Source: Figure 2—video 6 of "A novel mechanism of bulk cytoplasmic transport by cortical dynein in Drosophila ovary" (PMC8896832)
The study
The oocyte is joined to its sister nurse cells by cytoplasmic bridges called ring canals. The authors use live imaging and RNAi knockdown to ask how material passes from nurse cells to the oocyte, and what microtubules and motors do in this.

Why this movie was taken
To compare microtubules in nurse cell-oocyte ring canals of live, dissected egg chambers in three conditions: control, zip-RNAi (against myosin-II heavy chain) and Dhc64C-RNAi (against dynein heavy chain). Jupiter-GFP, a tagged endogenous microtubule-associated protein, reports microtubules; GFP-Pav labels the ring canals. Both tags are GFP; the last frame is shown in grey. The file opens with a title card; the clips probably follow one another in the caption's order, but this is not confirmed, so check on-screen labels for genotype. The last frame has a single panel and a printed clock reading 300 sec. The frame interval and egg chamber stage are not stated for this movie. Scale bars 10 µm.

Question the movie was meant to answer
How do microtubules in the nurse cell-oocyte ring canals behave over time in each of the three conditions, and do they differ?

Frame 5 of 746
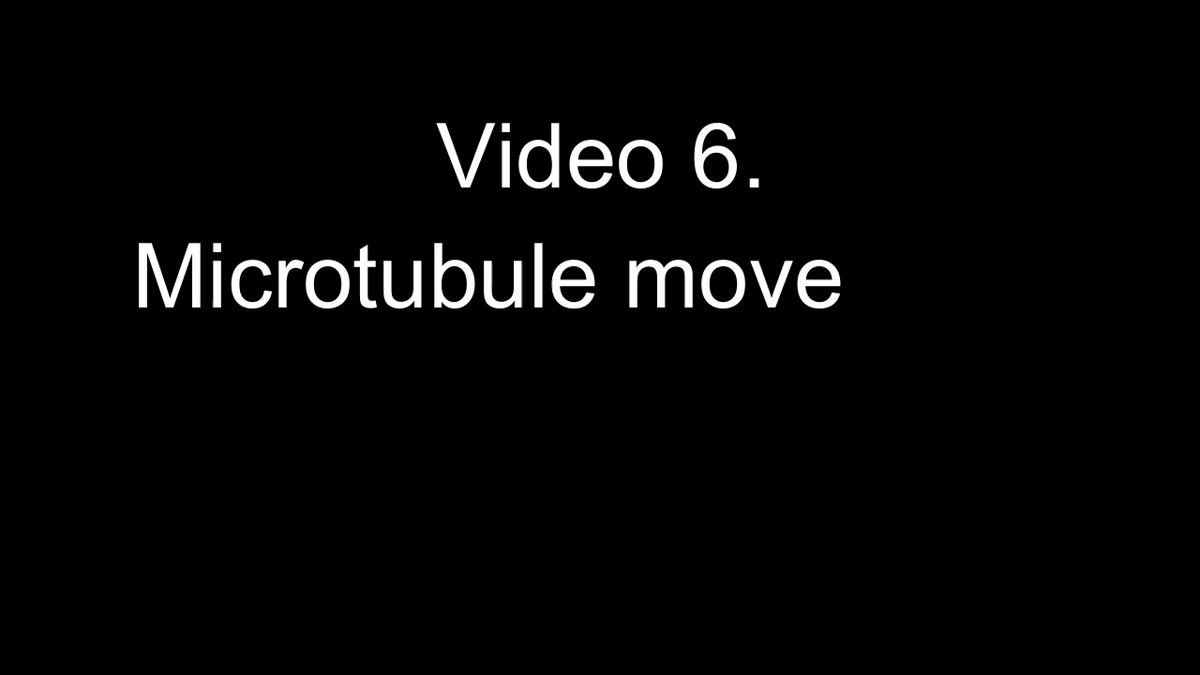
The Drosophila egg chamber is a germline syncytium of fifteen nurse cells and one oocyte, wrapped in somatic follicle cells. Incomplete cytokinesis leaves the sister cells joined by ring canals, actin-lined openings that keep Pavarotti, a kinesin-6, on their rims; GFP-Pav should therefore mark each gateway. From other work, nurse cells make RNA, protein and organelles for the oocyte, and microtubules run through these canals. Dynein walks toward microtubule minus ends and carries cargo to the oocyte, while myosin-II contraction is classically credited with squeezing nurse cell cytoplasm across during late dumping.

Jupiter-GFP coats microtubules, so the movie can ask whether filaments in a nurse cell-oocyte canal stay put as tracks, or bend, slide or drift through. Loss of myosin-II heavy chain (zip-RNAi) tests whether any such motion needs contractile force; loss of dynein heavy chain (Dhc64C-RNAi) tests whether it needs the minus-end motor. Whole filaments moving could mean motors pushing them or cytoplasmic flow carrying them, and growth or shrinkage at their ends could look similar.

No cell is visible yet: the opening card, its title still incomplete at "Microtubule move", shows no canal or microtubule, so the state of the egg chamber cannot be judged.

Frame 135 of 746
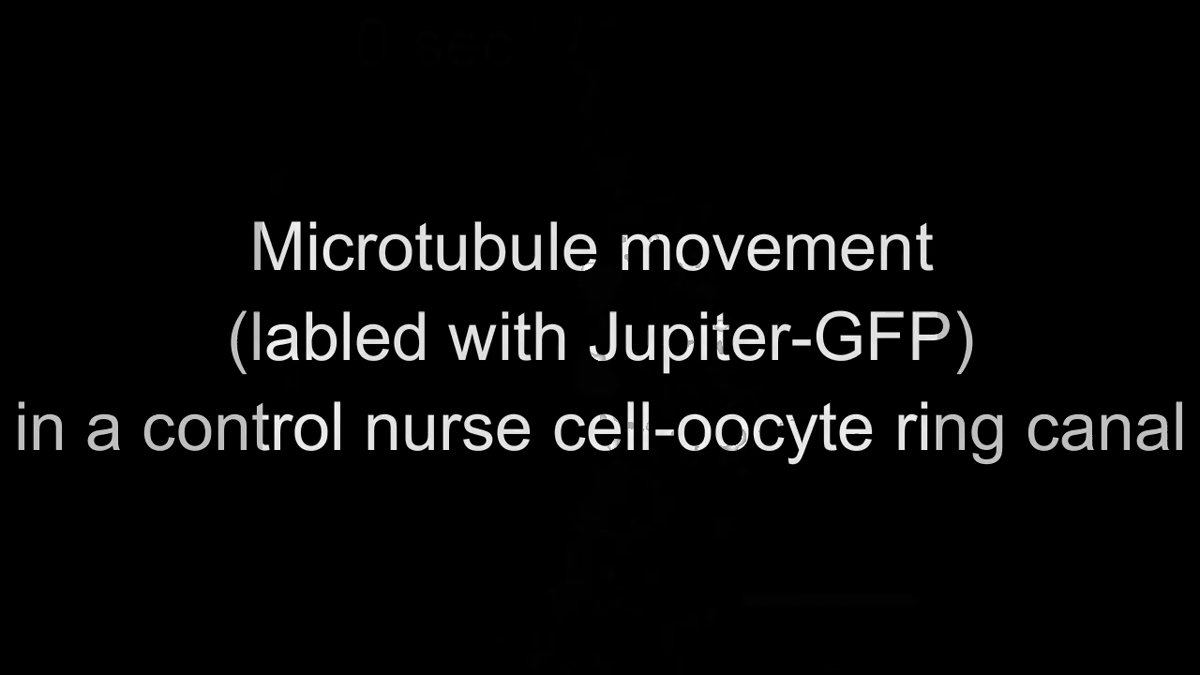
The egg chamber coming up is the control, with both dynein and myosin-II intact, so its nurse cell-oocyte canal will set the baseline for the two knockdowns. The caption names this genotype, and the canal's clip is only starting to fade in beneath it at a faint "0 sec". The Jupiter-GFP signal is still too dim to separate microtubules from the canal rim or the cell borders, so no microtubule behaviour can be read yet.

If microtubules serve only as fixed tracks, those in the canal should hold their position while dynein carries cargo along them. If filaments are themselves transported, whole segments should shift through the opening, probably toward the oocyte. Such movement alone would not separate motor-driven sliding from carriage by flowing cytoplasm.

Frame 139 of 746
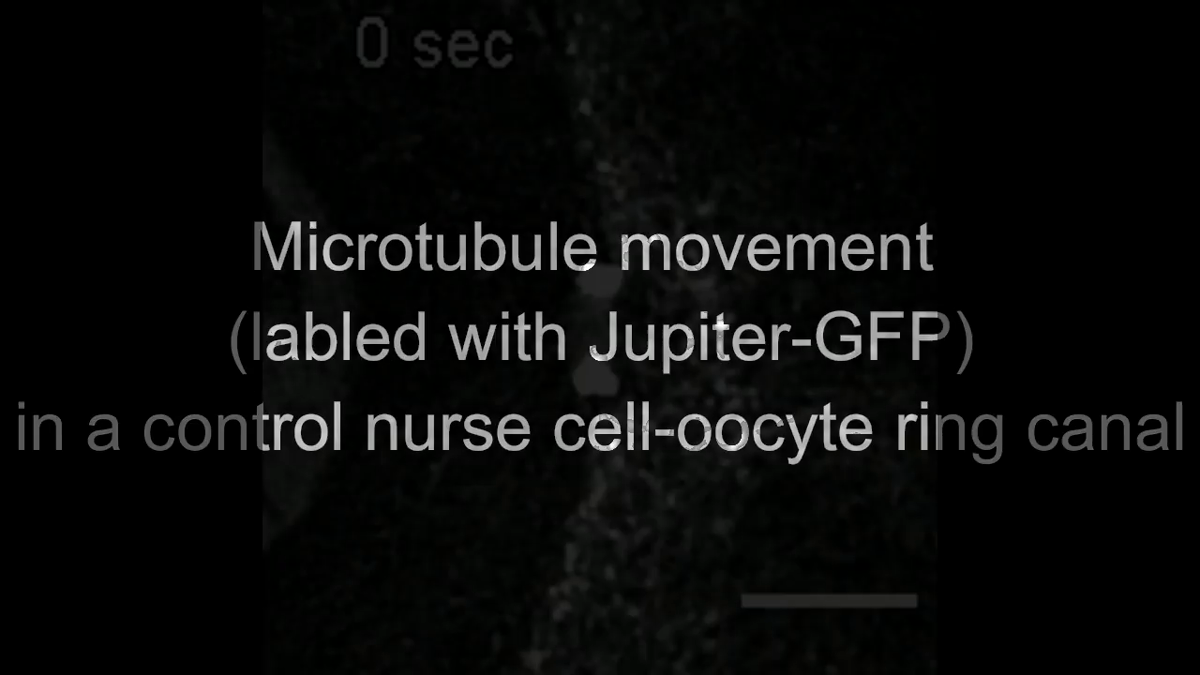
The nurse cell-oocyte canal of the control is now recognisable as an open gateway. Two compact GFP bodies face each other along the cell boundary, as expected where the optical section cuts GFP-Pav on opposite sides of the ring. Their centres lie roughly 5-6 µm apart by the scale bar, leaving a passage for cytoplasm and filaments between them.

The cell on one side holds a large, smooth-edged, faintly bright body, probably a nurse cell nucleus, since Pav also accumulates in germline nuclei in other work. That would make the opposite cell the oocyte. A speckled Jupiter-GFP mesh is denser along the boundary and on the presumed oocyte side, consistent with microtubules concentrated near the oocyte cortex.

The clock still reads 0 sec, so the brightening is only the clip fading in. Single filaments in the canal cannot yet be resolved, and their movement remains untested.

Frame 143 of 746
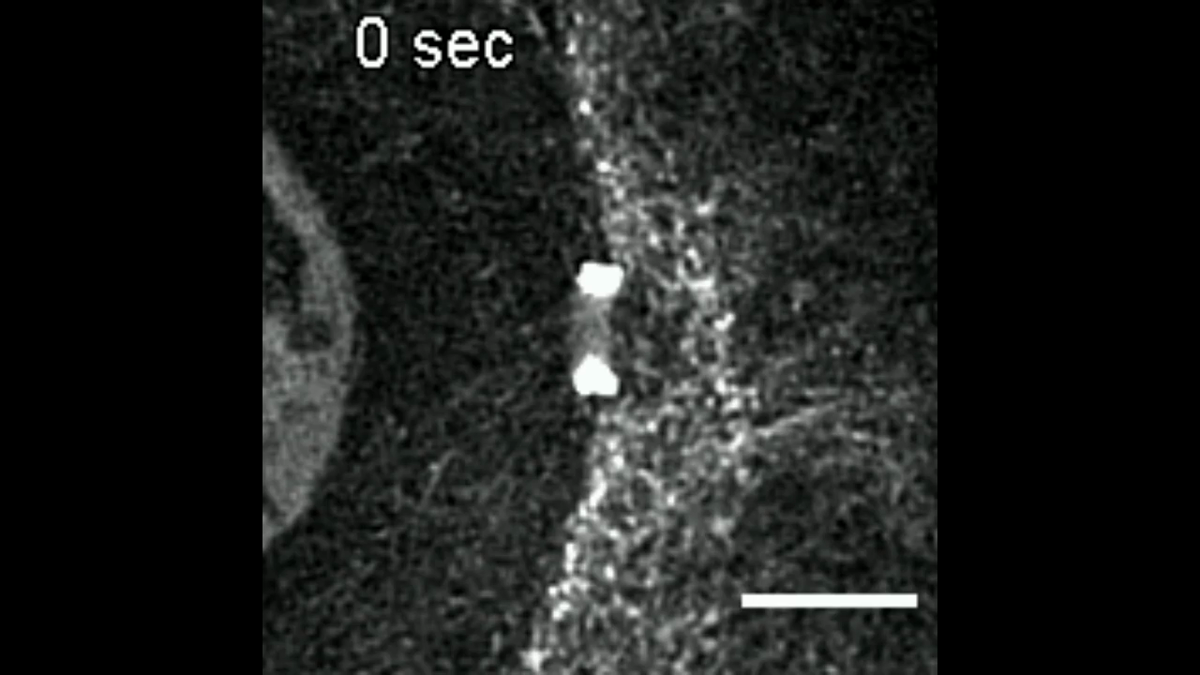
The control egg chamber's starting state is now readable: the oocyte holds a dense microtubule mesh just inside the canal, while the nurse cell holds far fewer. Jupiter-GFP fills a band roughly 5-9 µm deep along the oocyte side of the boundary, and a few longer fibres leave it for the oocyte interior, arching around a darker region. The nurse cell shows only faint, thin filaments, some slanting toward the canal. Its partly visible nucleus spans over 20 µm, with dark, signal-poor patches inside, which fits a polyploid nurse cell and strengthens the earlier cell assignment.

This asymmetry fits microtubules being nucleated or anchored at the oocyte's anterior cortex, as known from other work, but delivery from the nurse cells could also contribute. Diffuse signal bridges the two GFP-Pav rims; it may be out-of-focus ring wall rather than microtubules in the passage. The clock is still at 0 sec, so no movement has been tested.

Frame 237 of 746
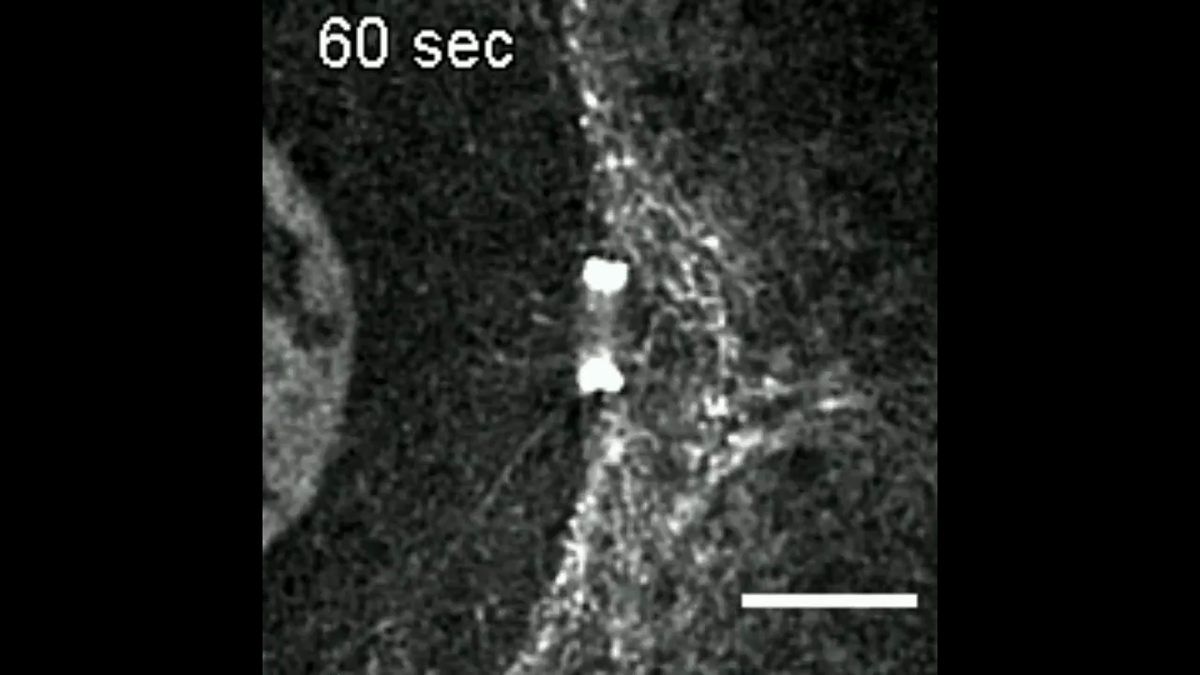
The control egg chamber moves its microtubules on both sides of a canal that stays open and nearly unchanged in width. The clock has run to about 300 sec and restarted, so 60 sec is a replay of the same cell. In clock order, a nurse cell filament runs into the opening just inside one GFP-Pav rim at 20-40 sec. By 90-100 sec new ones, one of them sharply bent, reach the opening beside both rims. Their arrangement changes between views only 10 sec apart. They could be sliding, flowing, growing and shrinking, or tilting out of the optical section, and none can be followed right through.

In the oocyte, fibre bundles arching around the signal-poor region until about 90 sec give way to fibres more parallel to the boundary by 150 sec. The dense zone persists, but little of its fine Jupiter-GFP pattern just inside the canal is still recognisable after 60 sec, far more change than the slow drift of the ring explains. The diffuse signal between the rims persists and still favours ring wall, so passage into the oocyte remains unproven.

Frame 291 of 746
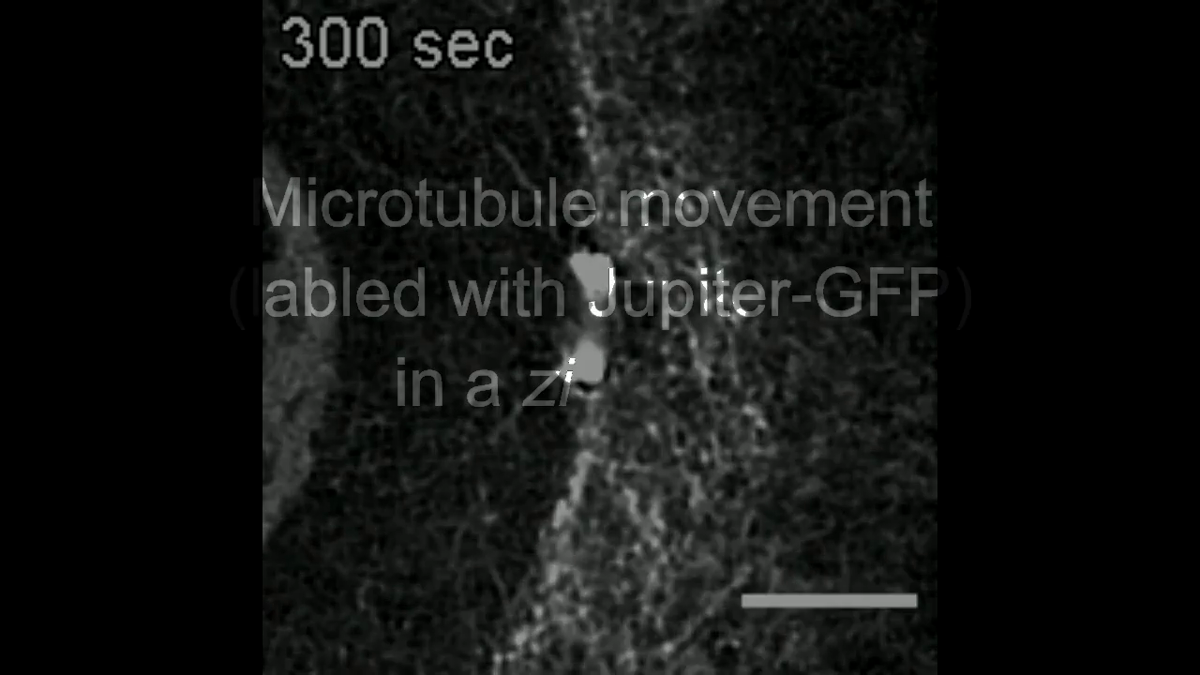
The control oocyte keeps a dense microtubule zone in front of the canal for the full 300 sec while replacing the fibres within it. The bundle that reached into the oocyte at 60 sec is mostly gone by 120 sec. By about 290 sec, the Jupiter-GFP mesh is more even, with several fibres running along the boundary. Turnover, sliding or loss from the optical section could each explain this.

The GFP-Pav rims stay 5-6 µm apart, so the gateway remains open. The ring and nurse cell nucleus shift together by about 1 µm, which points to drift of the whole egg chamber rather than flow through the canal.

On the nurse cell side, thin filaments converge on one rim at 290-295 sec but are not evident at 210 sec, so microtubules probably come and go at the mouth. None is traceable into the oocyte. The next caption, still incomplete at "zi", probably introduces zip-RNAi, the test of myosin-II.

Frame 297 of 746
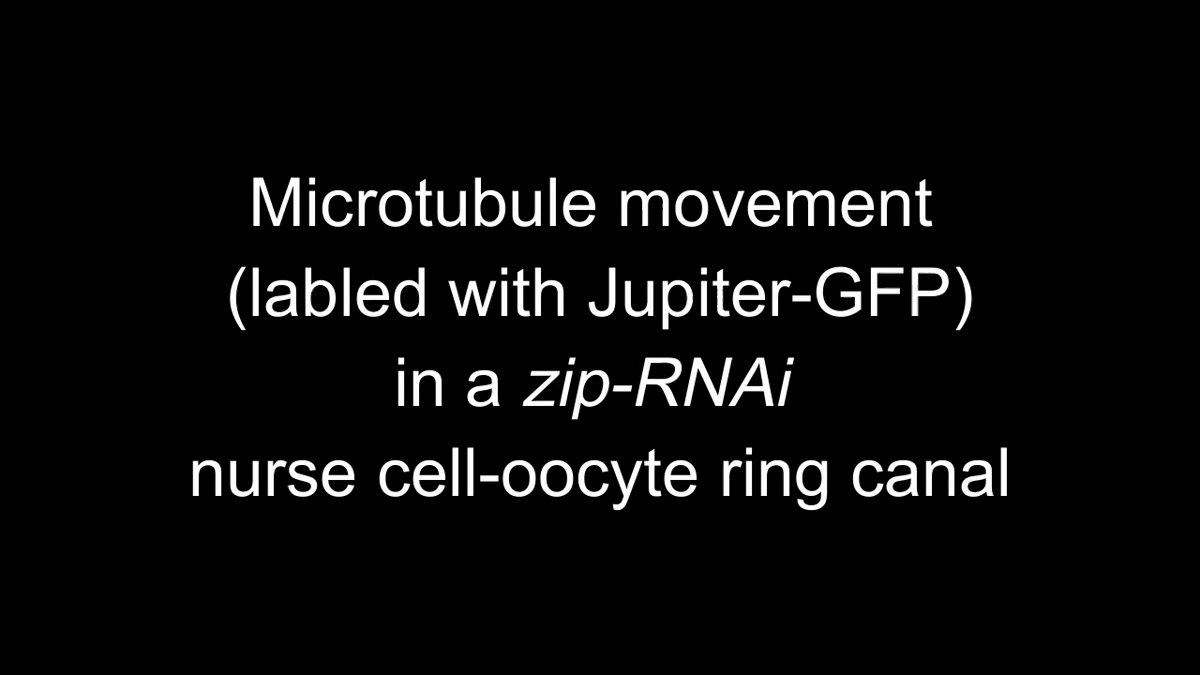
The next egg chamber is confirmed as zip-RNAi, so its germline, the probable target of the knockdown, should have less myosin-II heavy chain while keeping dynein. The control cell did nothing new before this caption: its clock stayed at 300 sec as the clip faded out, so the loss of Jupiter-GFP signal is not microtubule disassembly.

If actomyosin contraction at the nurse cell cortex drives cytoplasm, and microtubules with it, through the canal, filaments at the canal mouth should become more static here. If dynein does the work, or filament ends simply grow and shrink, fibres should keep changing much as in the control. Similar behaviour would argue against a strong need for myosin-II, though RNAi may leave some protein behind. No zip-RNAi cell is visible yet, so neither canal width nor microtubule movement can be compared.

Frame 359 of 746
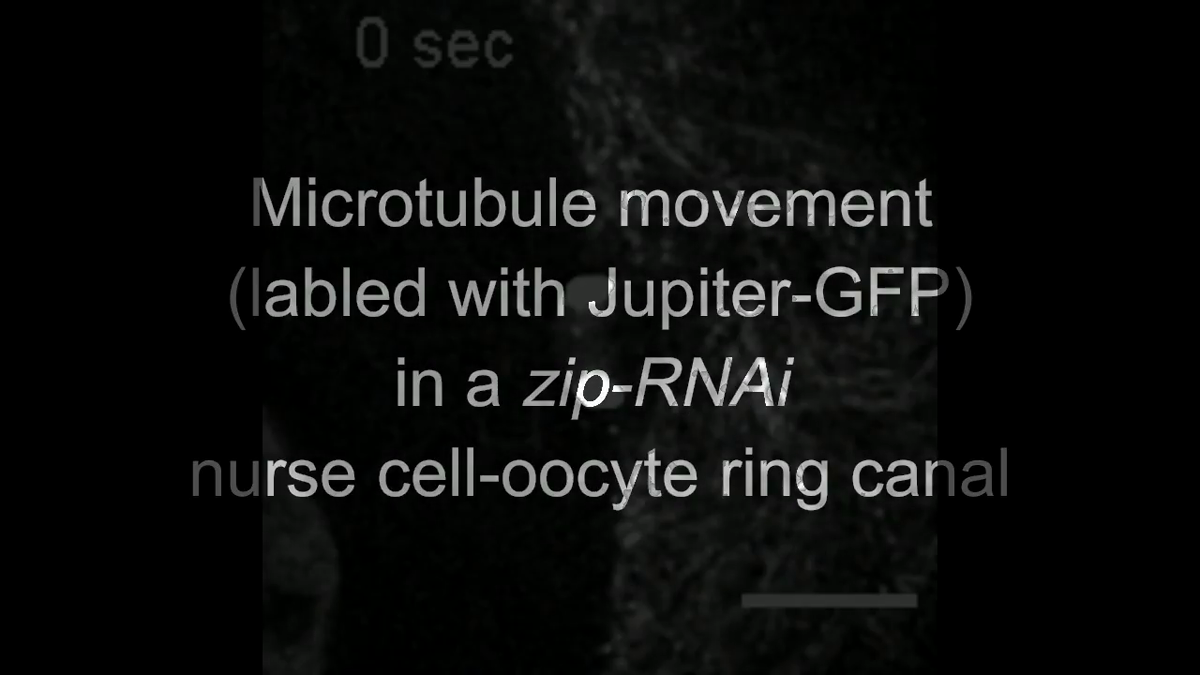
The zip-RNAi germline keeps a nurse cell-oocyte canal that looks open, so reduced myosin-II has not closed this gateway. Ring canals form from arrested contractile rings during the cyst divisions [PMC8106954], so this one may predate an effective knockdown, and its presence does not test a role in building it. Through the fading caption, two compact bodies, probably the GFP-Pav rims, sit on the cell boundary a little under 6 µm apart, the control width.

The probable oocyte already holds a Jupiter-GFP mesh along the boundary and deeper inside, with some fibres running away from it. The nurse cell is nearly dark apart from part of a faint rounded body, probably its nucleus. The microtubule asymmetry seen in the control therefore seems to survive reduced myosin-II, as expected if nucleation or anchoring at the oocyte cortex, or dynein-dependent delivery, maintains it. How complete the knockdown is remains unknown.

The clock reads 0 sec and the clip is still fading in, so the brightening is not microtubule assembly, and filament movement is untested.

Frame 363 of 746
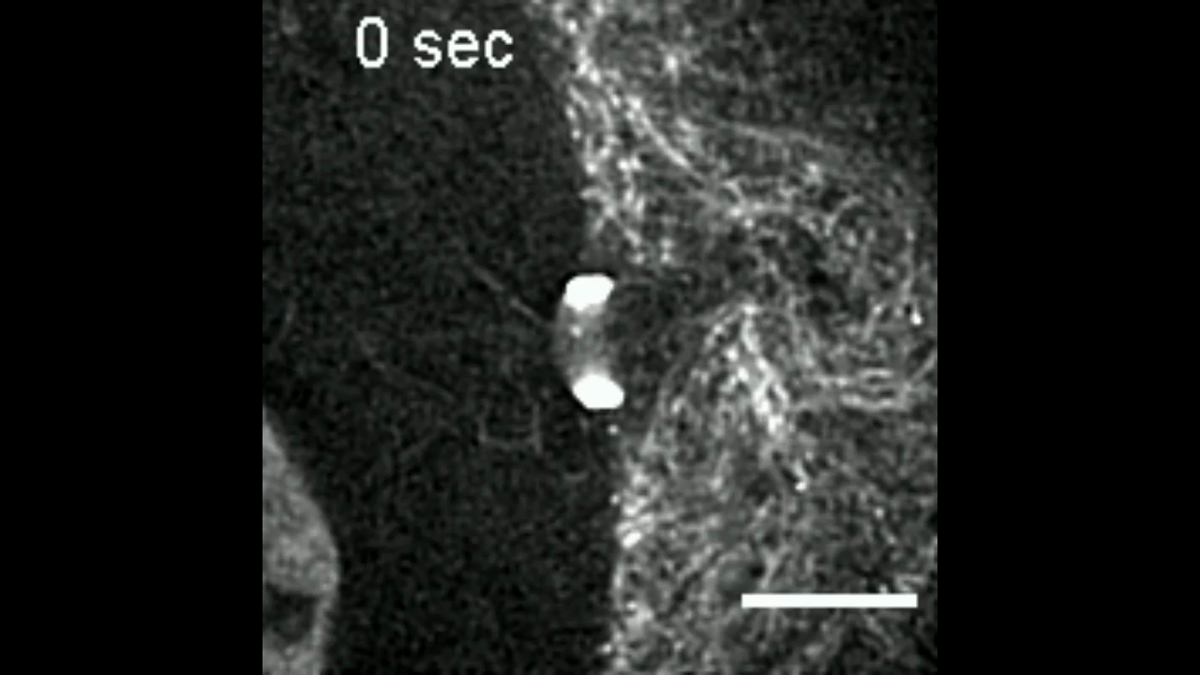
The zip-RNAi oocyte keeps a dense microtubule network despite the myosin-II knockdown, while its nurse cell holds only sparse single filaments, so this clearer view upholds the asymmetry noted earlier. The GFP-Pav rims sit about 6 µm apart, as in the control, with a diffuse band bowed between them that is probably ring wall.

Just inside the canal, the oocyte's Jupiter-GFP mesh parts around a signal-poor pocket several micrometres deep. Fibres border the pocket and meet at a peak deeper in the oocyte. Cytoplasm entering from the nurse cell could push the mesh aside like this, but so could a large organelle or a lack of microtubule anchoring at the opening.

In the nurse cell, one thin filament about 6 µm long slants into the opening just inside one rim, and a few others, some sharply bent, lie nearby. Bends could record motor forces or flow, but the clock still reads 0 sec, so whether these filaments move without full myosin-II remains untested.

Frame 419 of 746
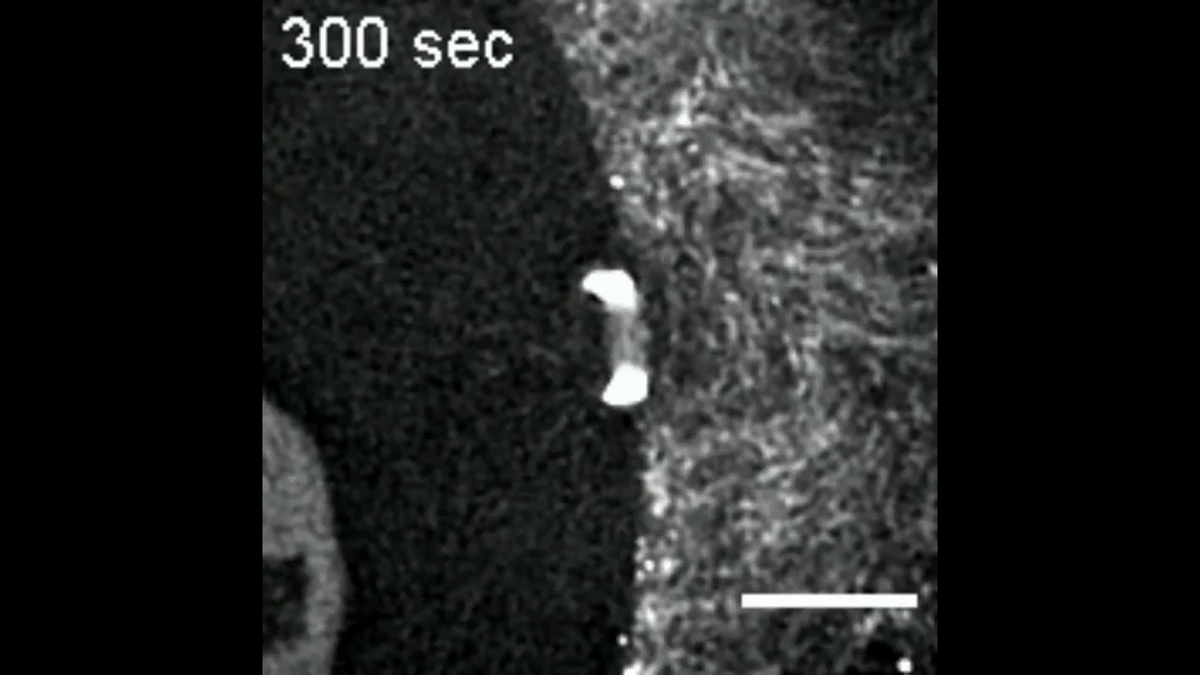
The zip-RNAi egg chamber appears to draw a nurse cell microtubule into the canal, so such movement does not obviously need full myosin-II levels. The filament aimed into the opening at 0 sec lies about 6 µm outside it at 15-20 sec, 4 µm at 40 sec and 3 µm at 55 sec, and is gone by 120 sec. From 15-20 sec a fibre crosses the signal-poor pocket on the oocyte side, from the opening toward the peaked bundle. Entry at roughly 3-4 µm/min fits best, although the fibre cannot be joined to the filament across the diffuse ring signal, and shrinkage or tilt could shorten the outside part. At 180 sec another filament reaches the same rim from the other side of the mouth.

In the oocyte, the fibres bordering the pocket rearrange and by 260-300 sec disperse into a finer Jupiter-GFP mesh. That mesh occupies the pocket's outer part, while the first 4 µm inside the canal stay about half as bright as the mesh elsewhere. A lasting clearance at the mouth would fit steady inflow or weak anchoring there.

The GFP-Pav rims stay 5-6 µm apart but shift about 1.5 µm toward the oocyte, through ring tilt, cortical deformation or drift. Dynein remains a candidate driver, untested here.

